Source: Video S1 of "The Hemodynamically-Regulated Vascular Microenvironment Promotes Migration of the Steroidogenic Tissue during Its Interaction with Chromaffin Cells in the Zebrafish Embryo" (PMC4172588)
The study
The authors alter blood flow in zebrafish embryos with drugs or gene knockdown, and examine the interrenal gland (the fish counterpart of the adrenal gland), nearby vessels and their surrounding matrix.

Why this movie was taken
It is one of three movies used to check circulation under 2,3-butanedione monoxime (2,3-BDM), a drug that acts on heart muscle contraction. It shows one living embryo at 36 h post-fertilization treated with 6 mM 2,3-BDM; the companion movies show an untreated wild-type embryo and one given 2 mM. The embryo's genotype is not stated for this movie. It is a single panel from a stereomicroscope with an eyepiece camera, with no fluorescent marker described; colours are those of the transmitted-light image. Anterior is to the left. The caption gives the posterior cardinal vein as the vessel of interest, but no label in the frames marks it. No clock or scale bar is printed; frame interval, real duration and scale are not given.

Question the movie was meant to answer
What is the state of blood flow in the posterior cardinal vein of an embryo at this drug dose?

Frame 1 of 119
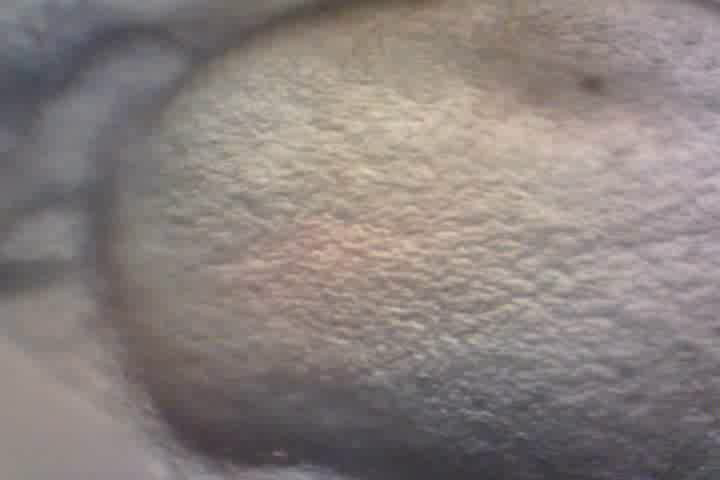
The embryo's circulation at 36 h is normally a closed loop: the heart pumps blood through the dorsal aorta to the trunk and tail, and the posterior cardinal veins return trunk blood to the common cardinal veins, which sweep over the yolk to the heart's inflow. 2,3-BDM inhibits the myosin ATPase, so cardiac muscle should contract weakly or not at all. The vessels would then lose the pressure that drives flow and the shear felt by their endothelium, which is why the authors can use it to ask how flow shapes the interrenal gland and its surroundings. Here 6 mM tests whether venous return persists at the higher dose.

The yolk cell fills most of this view, its coarse texture probably reflecting packed yolk material, with paler, less opaque embryonic tissue beyond its anterior margin, where the head and pericardial region should lie. No posterior cardinal vein can be traced with confidence; it should run in the trunk, above the yolk. A faint reddish patch over the yolk could be blood, since primitive erythrocytes carry haemoglobin by this age, but uneven lighting could also produce it. One still cannot separate stationary from moving blood, so the evidence must come from whether cells shift or the heart region pulses in later frames.

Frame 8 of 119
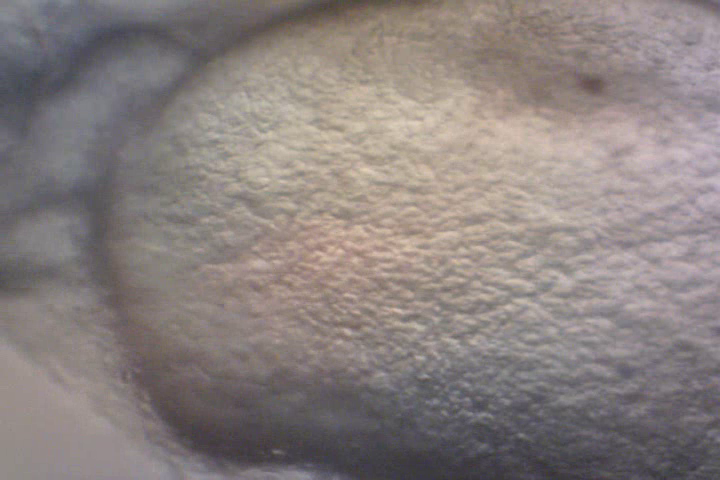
The heart region first moves at frame 8, so 6 mM 2,3-BDM has probably not stopped the heart muscle completely. Frames 1 to 7 hold a single image that only gains detail, so their stillness says nothing about the heart. At frame 8 the tissue in front of the yolk has changed, and the yolk surface just behind it has shifted away from the heart by roughly a quarter of a surface grain or more, while the yolk beneath the trunk has not moved. The shift fades with distance from the heart, as expected if the heart or its inflow pushes or releases the tissue next to it; drift of the whole embryo would carry all of it.

This is one displacement, so it cannot yet be called a beat, and it could be muscle recoil or blood pushed back from the inflow. No brisk stream of blood cells crosses the yolk. The reddish patch stays in place, which tells little about flow, since a vessel full of moving cells would keep the same tint. The posterior cardinal vein cannot be identified, so its flow remains open.

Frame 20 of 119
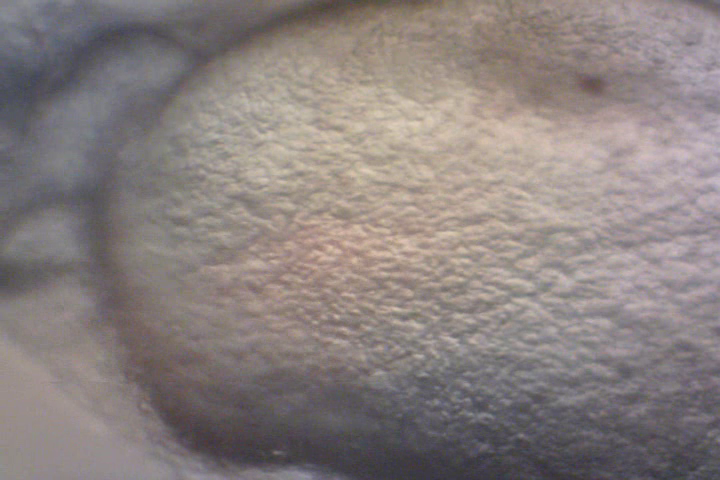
The embryo's heart region is moving back and forth, so 6 mM 2,3-BDM has probably weakened the heartbeat without abolishing it. The yolk surface behind the heart is drawn toward it by frames 12 to 14, springs back by 16 to 19, and is drawn toward it again at 20. The tissue in front of the yolk changes at the same steps: at frame 20 the dark band beneath the pale compartment slants to the yolk and the fine grain ventral to it smooths out. The displacement is about a quarter of a surface grain in the central yolk, larger near the heart and almost nil beneath the trunk and farther posteriorly. A local, reversible pull of this kind fits a contracting heart or inflow tract better than drift, refocusing or compression.

The pull need not mean ejection, because partly inhibited myosin may generate too little pressure. Blood in the veins over the yolk could be rocked to and fro, or the yolk surface itself could be tugged. No brisk stream of erythrocytes appears, the posterior cardinal vein is not identifiable, and two pulls cannot establish a rhythm.

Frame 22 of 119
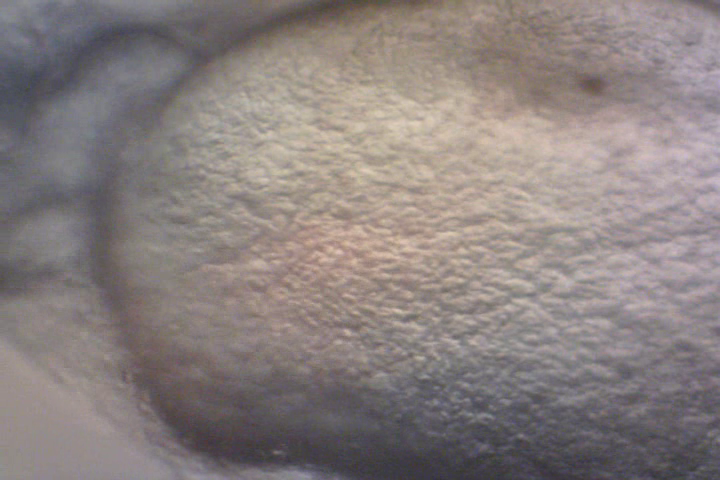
The heart region is probably in the opposite phase of its beat, or recoiling. Between frames 20 and 22 the dark band under the pale compartment loses its tilt and draws back from the yolk margin, the compartment's rim softens and the fine grain beside the yolk returns. At the same step the yolk surface springs back away from the heart, most strongly beside it, while the dark spot above the yolk stays in place. Wall and yolk therefore move together, and the movement starts in the heart region.

This return resembles the one by frame 16, which strengthens the case for repeated contraction, with some myosin heads still cycling at 6 mM. The two pulls toward the heart are only about six to eight frames apart, too few to give a rate, and it is unclear which chamber moves or whether the pull is contraction or filling.

The yolk surface goes out and back with no obvious forward step over this short interval, so wall motion is not yet linked to net flow. The posterior cardinal vein remains unidentified.

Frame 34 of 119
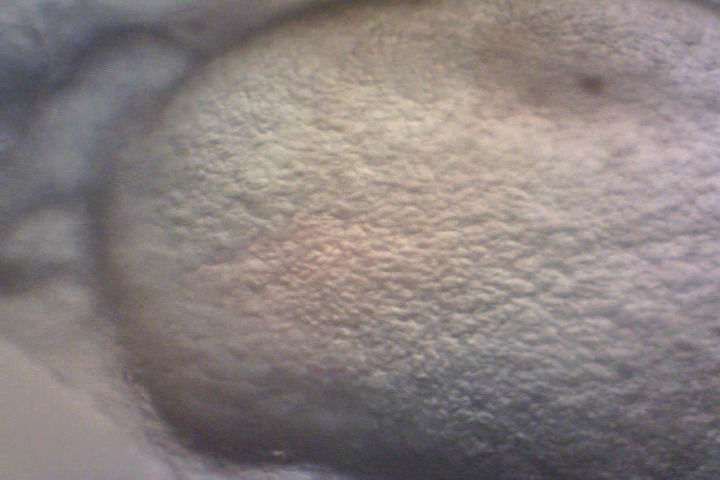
The heart region keeps beating weakly, so 6 mM 2,3-BDM seems to leave some cardiac myosin cycling. After the recoil at frame 22, the yolk surface behind the heart lies farthest from it at frame 26, is drawn toward it by 28 and is still, or again, in that position at 34. The tissue of the heart region changes at the same steps, and at frame 34 the dark band beneath the pale compartment slants up to the yolk. The dark spot above the yolk and the posterior yolk barely move, so the force arises near the heart.

The softer grain ventral to the band at frame 34 accompanies this pulled position, so it may partly be tissue in motion or tilted out of focus, although compression would also soften it. The spacing of the pulls is uneven, and the beat may be irregular or sampled too sparsely to give a rate.

The movements still produce little output. The cell-like grain over the yolk is rocked back and forth, and any forward step is too small to judge here. This fits contractions too weak to drive circulation, but the posterior cardinal vein itself is not identifiable.

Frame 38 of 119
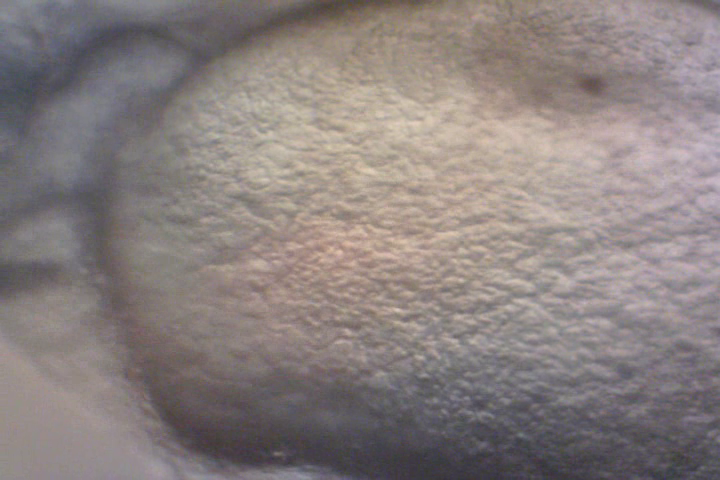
The heart region goes through another reversal, so some cardiac contraction probably persists at 6 mM 2,3-BDM. At frame 34 the dark band beneath the pale compartment slants up to the yolk margin. By frame 36 its yolk-side end has faded, and by 38 the band is flatter, darker and blunt-ended, with paler tissue between it and the yolk. The yolk surface springs away from the heart between 34 and 36 and stays there at 38, the displacement fading with distance from the heart, so wall and yolk again change position together.

These frames cannot assign the phases: the band could be heart wall or an inflow region that shortens as it contracts and lengthens as it relaxes, and the pull on the yolk could belong to either.

The grain over the yolk moves as one sheet and returns, without a visible stream of erythrocytes. The reddish patch keeps its place, but a vessel full of moving cells would keep the same tint, so this is weak evidence of stasis. Residual myosin cycling that generates too little pressure for ejection remains the likeliest reading, and flow in the posterior cardinal vein, still not identifiable, is unresolved.

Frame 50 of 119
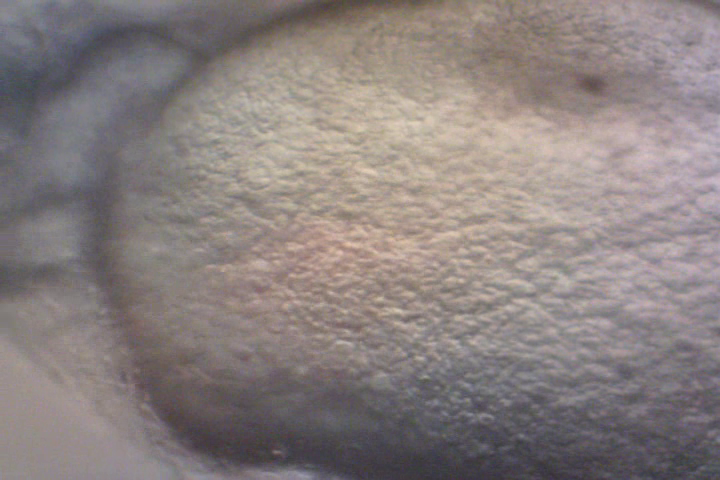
The heart region keeps changing shape, so cardiac muscle treated with 6 mM 2,3-BDM probably still contracts weakly. The dark band, blunt and separated from the yolk by paler tissue at frames 38 and 40, slants up to the yolk margin by 42 to 44, looks flatter and broader at 46, and is slanted and thinner by 50. The yolk surface behind the heart follows: it is drawn toward the heart by 42 to 46 and released by 48 to 50. The slanted band at 50 occurs with the yolk released, so slant alone does not mark the pulled phase, and the uneven sequence gives no beat rate.

A net movement may now be separable from this rocking. Along a band running from the ventral edge of the trunk down over the central yolk, the grain lies slightly farther ventral at 50 than at 38, in the same released phase, while the yolk on either side has hardly advanced. This is the course expected of blood in the common cardinal vein, which receives the posterior cardinal vein, so the creeping grain is probably slowly moving erythrocytes. The step is far smaller than one grain, so any output is very weak.

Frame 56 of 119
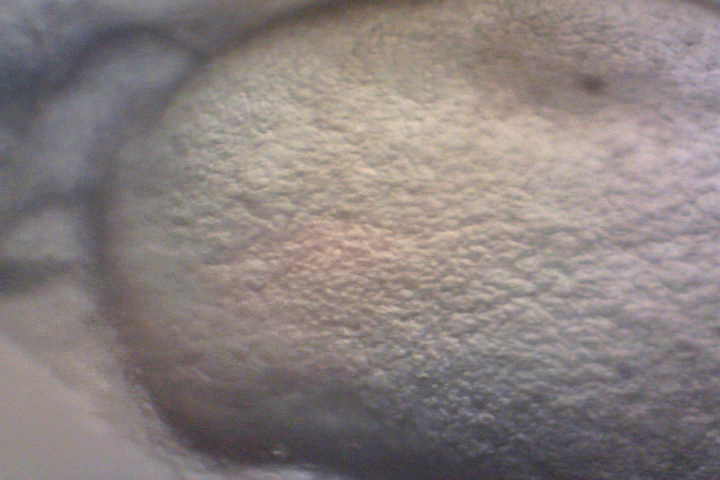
The heart region makes another stroke between frames 54 and 56, as a weakly contracting heart with residual myosin cycling would. The dark band under the pale compartment becomes thicker and darker, the compartment's upper border arches more clearly, and the fine grain ventral to the band blurs. At the same step the yolk surface behind the heart is drawn toward it by about a quarter of a surface grain, with the posterior yolk and the dark spot above it almost still. Wall and neighbouring yolk therefore share one local pull. The stillness before it is not a real rest, because frames 50 to 53 hold one image.

The thicker band could be wall muscle shortening, or tissue tilting into view or focus. The compartment could be a chamber lumen or pericardial fluid, so its rounding does not show filling.

Over this single stroke the grain in the probable venous band only rocks toward the heart, and no brisk stream of erythrocytes appears. The pull may therefore displace blood without delivering it, and the posterior cardinal vein itself remains unidentified.

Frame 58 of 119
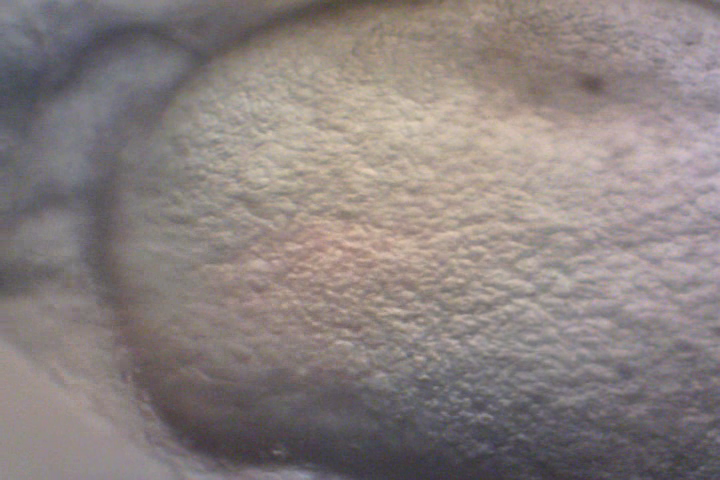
The heart region reverses its last shape change within two frames, as expected of a muscle wall that deforms briefly and recoils, so weak contraction probably persists at 6 mM 2,3-BDM. At frame 56 the dark band below the pale compartment tapered to the yolk margin; by frame 58 its yolk-side end has faded, leaving a blunt end and paler tissue in between. The compartment's upper border also loses contrast. The yolk surface behind the heart springs part of the way back, while the posterior yolk and the dark spot above it stay almost fixed, so the recoil centres on the heart region and is not drift.

The blunt state resembles frames 38 to 40, when the yolk was also in its released position, so the tissue seems to revisit the same configurations. Borders and yolk changing together makes a moving chamber or inflow wall more likely, but does not identify systole.

The grain over the yolk returns with the recoil. A to-and-fro movement of this kind gives little or no ejection in one stroke, and the posterior cardinal vein itself is still not identified.

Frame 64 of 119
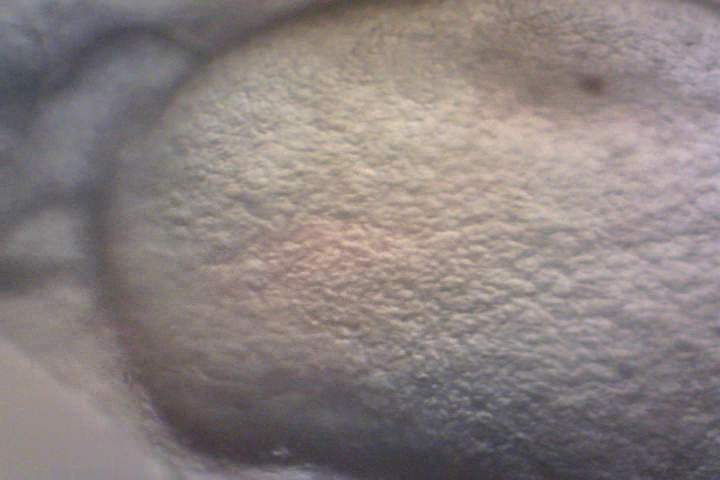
The heart region recoils further and then makes a new stroke, which fits cardiac muscle that still contracts weakly because 6 mM 2,3-BDM has not silenced all its myosin. Frames 58 to 61 hold essentially one image, so they are not a pause in the beat. At frame 62 the band under the pale compartment is dark and blunt, the grain ventral to it is crisp, and the yolk surface lies in its released position. By 64 the band reaches the yolk margin, the compartment looks brighter and better bounded, and the yolk surface has been drawn toward the heart, one of the larger pulls so far. The posterior yolk hardly moves.

Crisp grain at frames 50 and 62 and soft grain at 56 and 64 accompany the released and pulled positions, so tissue motion or tilt probably contributes to the blurring as well as compression. Brightening of the compartment does not show it filling with blood.

The grain in the venous band over the yolk is carried toward the heart and no stream follows, so this stroke still shows little or no output.

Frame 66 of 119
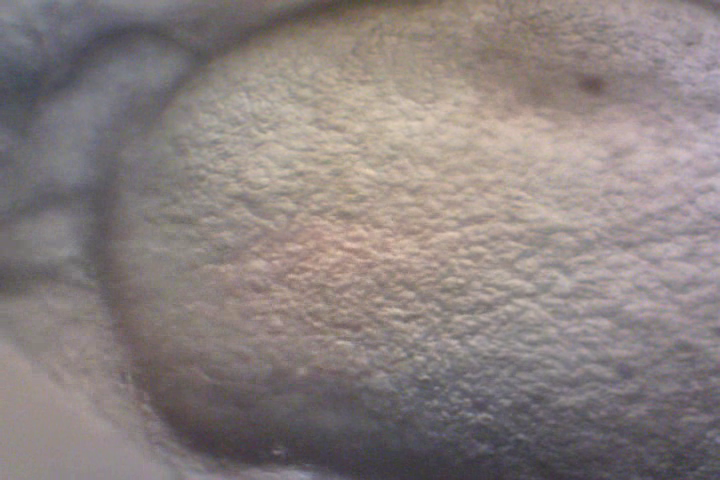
The heart region changes shape again within two frames, consistent with cardiac muscle that still shortens and recoils weakly because 6 mM 2,3-BDM leaves some myosin cycling. At frame 64 the dark band under the pale compartment ran thick and nearly level to the yolk margin. By frame 66 its yolk-side part has thinned to a faint line that bends ventrally before meeting the yolk, and a paler wedge has opened above it. The compartment has dimmed and its upper border is softer. The yolk surface springs away from the heart at the same step, strongly beside it and hardly at all farther back, so the wall's bending and the release of the yolk are one event.

The band keeps a thin connection to the yolk, so the blunt end seen at frames 38 and 58 may sometimes have been this thinned wall lost to blur or compression, not true withdrawal. The paler wedge does not establish filling.

The grain over the yolk returns nearly as far as it was drawn, so ejection in this stroke is not shown; the posterior cardinal vein itself remains unidentified.

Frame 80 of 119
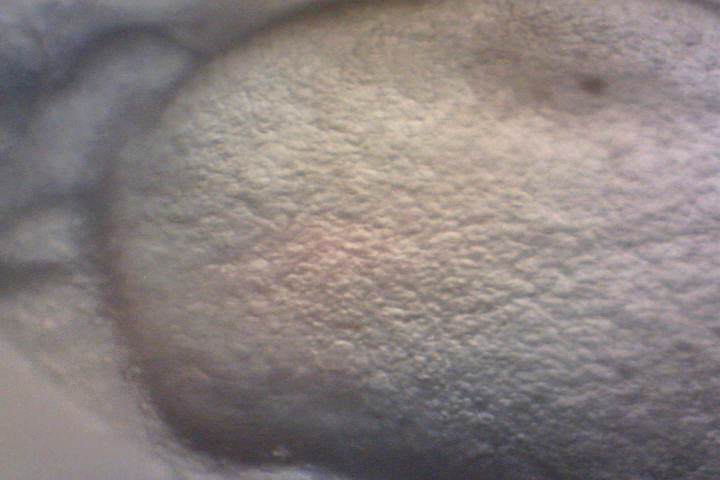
The heart region goes through another cycle of pull and release, so some cardiac muscle probably still contracts weakly under 6 mM 2,3-BDM. The band under the pale compartment, thinned toward the yolk at frame 66, thickens by 68 to 71 while the yolk surface stays released. At 72 to 74 the band lies nearly level, reaching the yolk margin, and the yolk surface is drawn toward the heart. By 76 to 80 the yolk is released again, and at 80 the band's end is dark and blunt. The posterior yolk hardly moves, so the pull comes from heart or inflow wall, though which state is systole remains unclear.

Small bright specks ventral to the band appear in the released phase. The clearest returns to the same place, so it is probably fixed tissue and not a travelling blood cell.

The grain in the band crossing the yolk behaves differently: compared in the same phase, it has crept a little farther ventrally between 66 and 80. Probable erythrocytes in the common cardinal vein are thus still advancing, far more slowly than the rocking that each beat imposes. Net venous flow is very weak, but perhaps not zero.

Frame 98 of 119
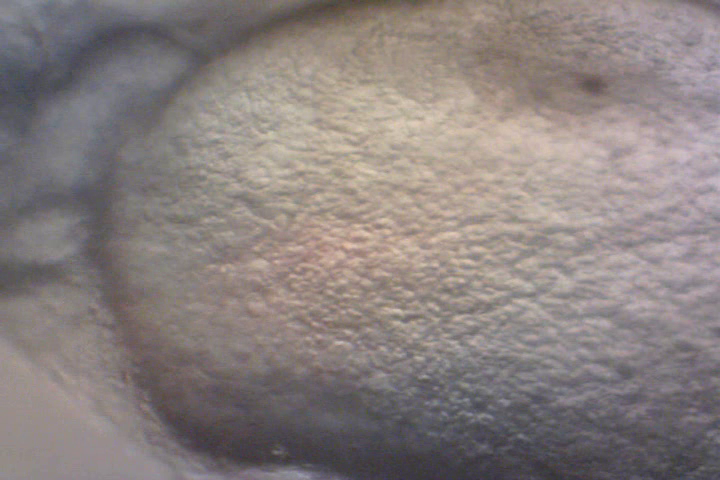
The heart region is still beating late in the recording, so the weak contraction that probably survives 6 mM 2,3-BDM shows no obvious sign of dying out. The band under the pale compartment, dark and blunt at frame 80, softens by 83, is fading at 86 to 89, is dark and blunt again at 90 to 92, and slants up to the yolk by 95 to 98. The yolk surface is drawn toward the heart at 86 to 89 and released at 90 to 95, so band and yolk still move together. The pull seems smaller than in earlier strokes, but the sampling is too sparse to show a decline, count beats or identify systole.

The bright speck ventral to the band is lost at 86 to 89 and back in the same place by 90 to 95, supporting fixed tissue over a circulating cell.

The grain in the band over the yolk continues its slow ventral creep past neighbouring yolk that stays put. This is the strongest sign that some blood still moves in the common cardinal vein. No brisk stream appears, so venous return is at most a trickle.

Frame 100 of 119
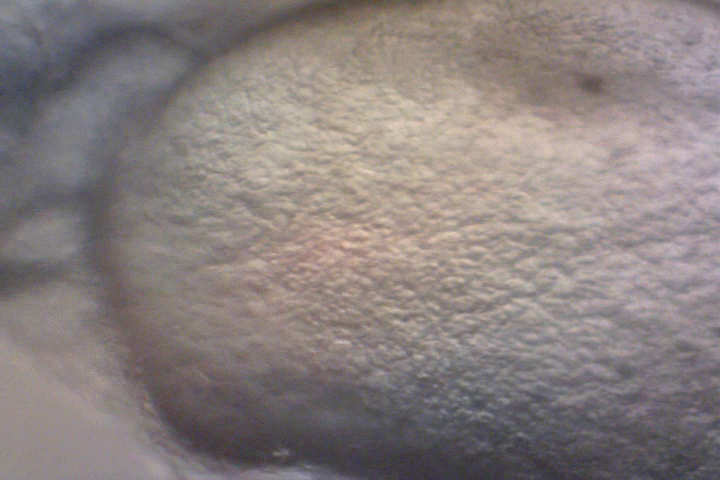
The heart region begins another stroke over these two frames, so weak contraction continues under 6 mM 2,3-BDM. The yolk surface behind the heart is drawn toward it, by less than in the strongest earlier pulls, while the posterior yolk barely shifts. The band under the pale compartment keeps its slant toward the yolk but loses contrast at its yolk-side end, and the fine grain ventral to it blurs, as in most earlier pulled positions. Compression may add to the blur, but it would not carry the yolk grain toward the heart in a graded way.

Fading of the band's end has accompanied both pull and release, so it does not mark a phase by itself. The displacement of the yolk surface is the firmer sign that the heart region is moving.

The grain over the yolk is rocked toward the heart, and no stream of erythrocytes appears in so short an interval. Output remains very weak at best, and the posterior cardinal vein itself is still not identified.

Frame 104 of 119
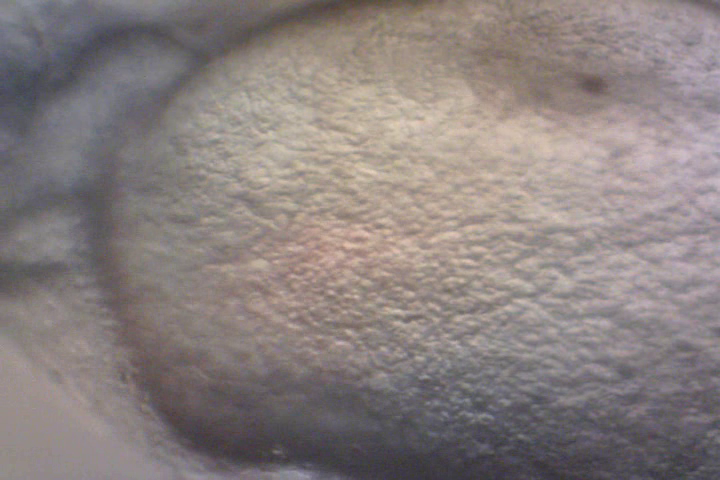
The heart region completes the stroke and recoils, so wall movement clearly persists late under 6 mM 2,3-BDM. At frames 102 to 103, which show one image, the band under the pale compartment slants faintly up to the yolk margin and the yolk surface is still drawn toward the heart. At 104 the band is darker, level and blunt, paler tissue separates it from the yolk, and the yolk surface has sprung away from the heart. The shift is large beside the heart and almost absent in the posterior yolk, so it is a real local recoil, although the tissue ventral to the band turns crisp in the same frame.

The dark, blunt state was also seen at frames 80 and 92, but similar states at 38 and 62 do not fit an even spacing, so no rhythm can be read from it.

The grain over the yolk swings back with the recoil. One stroke still carries it almost nowhere, which is what a heart with too little force for effective ejection would do. The posterior cardinal vein itself remains unidentified.

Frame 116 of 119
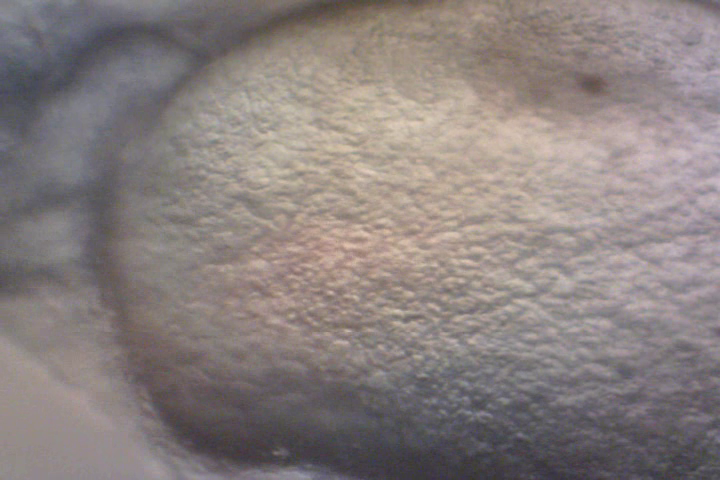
The heart region keeps beating almost to the end of the recording, so residual contraction under 6 mM 2,3-BDM remains the likeliest reading. The pale compartment's upper border slopes at frame 106, arches through 108 to 112 as the compartment looks fuller, and slopes again by 116. The band below it is dark and blunt at 108 to 110, broad and in contact with the yolk at 112, and fainter and shorter at 116. The yolk surface is released through 106 to 110, drawn toward the heart at 112 and partly released at 116, so wall and yolk again move as one, with too little myosin force to pump effectively.

The dark, blunt state returns only four frames after 104, so the timing stays irregular and gives no rate. The ventral speck is bright in one place from 108 to 112, supporting fixed tissue, and its loss at 116 does not show transport.

The grain in the band over the yolk lies still a little farther ventral at 110 than at 104, both in the released phase, while the posterior yolk keeps its place. Probable blood cells in the common cardinal vein are still inching along, far short of a stream.

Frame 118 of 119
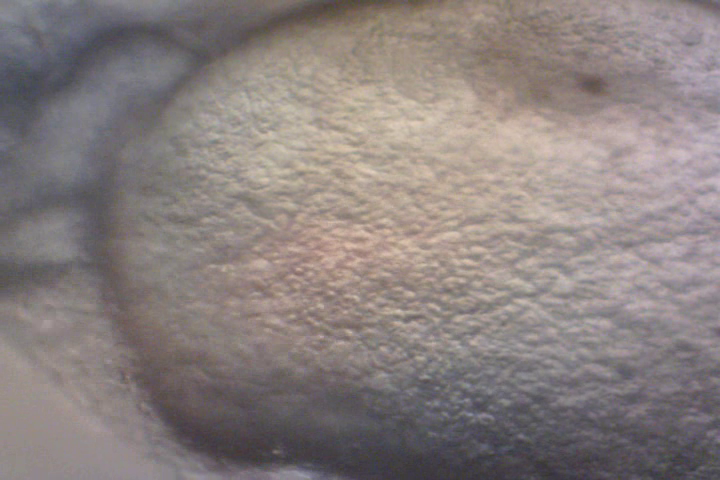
The heart region is still recoiling as the recording closes, so 6 mM 2,3-BDM has probably weakened cardiac contraction without abolishing it. The band under the pale compartment, faint and short at frame 116, is thicker and darker by 118, and its dorsal edge runs as a thin extension to the yolk margin. The yolk surface behind the heart moves a little farther away from it, while the posterior yolk and the dark spot above it stay almost still, so the recoil is local. The tissue ventral to the band sharpens, and the bright speck there returns to its old place, again behaving as fixed tissue.

Each beat rocks the yolk surface and the blood lying on it, but little is carried forward. Over the whole recording the grain pattern in the probable common cardinal vein has crept ventrally by well under one grain on average, and the fastest features by one or two, while the yolk on either side has stayed in place. That fits venous return reduced to a trickle, not proven zero. The posterior cardinal vein within the trunk was never resolved, so its own flow is inferred from this outflow.

